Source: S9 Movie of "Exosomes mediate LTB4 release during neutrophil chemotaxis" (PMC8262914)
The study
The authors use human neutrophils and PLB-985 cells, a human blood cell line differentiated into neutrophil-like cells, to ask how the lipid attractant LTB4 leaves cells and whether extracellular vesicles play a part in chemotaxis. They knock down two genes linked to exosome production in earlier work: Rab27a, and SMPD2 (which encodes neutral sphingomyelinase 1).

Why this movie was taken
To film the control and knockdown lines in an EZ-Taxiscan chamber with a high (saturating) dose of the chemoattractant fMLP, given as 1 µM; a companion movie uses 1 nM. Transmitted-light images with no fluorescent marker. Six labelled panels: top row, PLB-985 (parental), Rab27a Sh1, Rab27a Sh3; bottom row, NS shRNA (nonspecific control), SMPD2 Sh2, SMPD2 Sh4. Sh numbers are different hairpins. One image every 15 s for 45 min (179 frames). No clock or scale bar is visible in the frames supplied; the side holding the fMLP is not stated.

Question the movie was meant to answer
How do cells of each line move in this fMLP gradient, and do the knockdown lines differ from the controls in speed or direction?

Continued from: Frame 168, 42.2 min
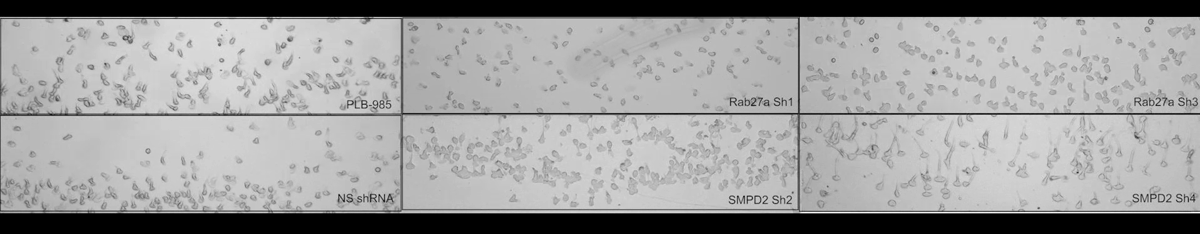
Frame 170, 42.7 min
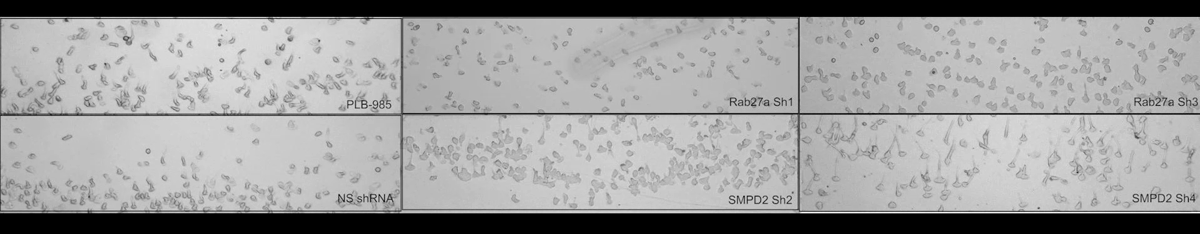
Rab27a Sh3 cells are mainly releasing and rebuilding their fronts and rears, since half a minute allows little travel. The cell stretched from the stationary speck shortens, lets go and becomes compact, leaving a clear gap. Its rear moves up much more than its front advances, which supports my suggestion that the rear was caught and points to myosin contraction, perhaps helped by adhesion turnover.

Beside it, a broad cell turns into a branched one, its body edging forward while its rear point stays. Competing actin protrusions probably cause this, a reminder that the dominant front can be lost temporarily. Farther ahead, an elongated cell widens at its leading end while keeping a narrow rear, so another cell is strengthening the correct axis. Two touching cells also draw apart, whereas a pair nearer the far edge stays joined.

SMPD2 Sh4 cells keep their long tails and the Sh2 band stays loosely joined, so the line comparison is unchanged.

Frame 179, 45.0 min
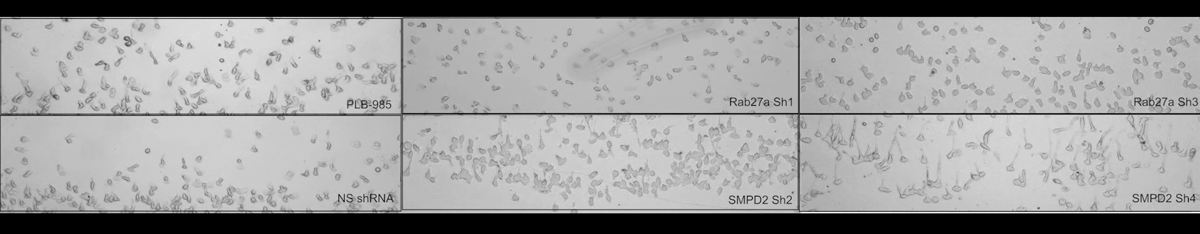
Rab27a Sh3 cells are still directing protrusion down the terrace at the end of the movie. Over 2.3 minutes the branched cell reduces its arms to a broad front with one rear point and gains nearly a cell length. It then spreads sideways onto the neighbour that had freed itself from the speck, which travelled alongside it, so neither was pursuing the other. Another cell draws out a thin tail and has largely reeled it in within about a minute, probably through adhesion turnover and myosin contraction. A large mass splits near 44 min, while two other cells join.

SMPD2 Sh4 cells still trail long tails, with one elongated cell becoming a teardrop, and Sh2 cells remain loosely banded.

Directed migration at this fMLP dose thus starts in every line but is not sustained equally. The typical Rab27a Sh1 cell now barely advances after the fastest start, whereas Sh3 started late and now makes the steadiest headway, so no consistent Rab27a effect appears. Control cells have slowed to about half their early pace. Both SMPD2 lines move about as fast as the controls now, so their lag reflects a slow start; adhesion and loading density remain possible causes.

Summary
Differentiated PLB-985 cells crawl like neutrophils. In other work, fMLP acts through FPR1 and Gi to drive actin assembly at the front while myosin II contracts the rear. At 0 min most cells lined the presumed loading edge, with some Rab27a Sh3 cells already inside, several of them rounded bodies that did not crawl. Parental and NS shRNA cells entered by 1.8 min and moved as dense bands by 6.3 min. The bands loosened, parental leaders reached the far edge by 22 min, and the typical control cell slowed to about half its early pace by the end. Rab27a Sh1 cells dispersed and crossed first, then slowed to under a third of their 15-min pace by 27.6 min and mostly stalled after 34 min. Rab27a Sh3 cells started slowly, held a steady pace as a chain that broke up by 27.6 min, and crossed from about 31 min. SMPD2 cells advanced from the start at roughly half the control front's rate and were still behind at 45 min, Sh2 as a loosely joined band and Sh4 as cells trailing long tails. Unequal motility was enough to explain the contacts that formed and broke throughout.

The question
The movie answers this partly. All six lines migrate away from the loading edge, so saturating fMLP still supports direction without full Rab27a or SMPD2 expression. Knockdown levels are not shown. Speed differences depend on time. Early (1.8 to 12.6 min) the SMPD2 lines and Rab27a Sh3 trail the control fronts. By 15 to 22 min the typical Rab27a Sh3 and SMPD2 Sh2 cell matches the typical NS shRNA cell, and later Sh3 is the fastest line. SMPD2 Sh4 stays near 0.15 cell lengths per minute and the slowing controls fall to that pace, so the final SMPD2 lag is mostly one of position. The two Rab27a hairpins disagree in opposite ways: Sh1 is fastest early and nearly stationary late, and its remaining movement is less directed; Sh3 is late but steady. No consistent Rab27a effect appears. Unequal loading and a single chamber per line limit the comparison, and LTB4 relay cannot be judged here.

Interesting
1. SMPD2 Sh4 cells trail long tails (15.4 to 45.0 min); in Sh2 they appear mainly in followers behind the band. Cells that orient normally but fail to retract the rear look like this in other work, with disturbed myosin control (PMC9630475). Altered ceramide might act there, but long tails also occur in NS shRNA cells of the 1 nM companion movie, so they are not unique to the knockdown. I am confident of the tails, but not of the cause. Rescue with hairpin-resistant SMPD2, plus imaging of integrins and active myosin, would test this.

2. Rab27a Sh1 cells start fastest and then nearly stop at every depth, while Sh3 cells do not. In the 1 nM companion Sh1 cells advance little throughout. Rab27a also promotes rear release through protease secretion in mouse neutrophils (PMC4221698), but that would predict long tails, which Sh1 cells mostly lack. Faster receptor desensitisation, a failing gradient in that chamber or a hairpin side effect are guesses. I am sure of the slowing. Repeat chambers with the lines exchanged, and a second fMLP dose added late, would test this.

3. Control cells slow as they cross, and the NS shRNA band leaves sparse ground where later entrants move faster than cells deeper in (30 to 45 min). Desensitisation near the source, crowding, or cells breaking down fMLP could each do this. This is a guess. Varying cell density, blocking peptidases and imaging labelled fMLP would test it.

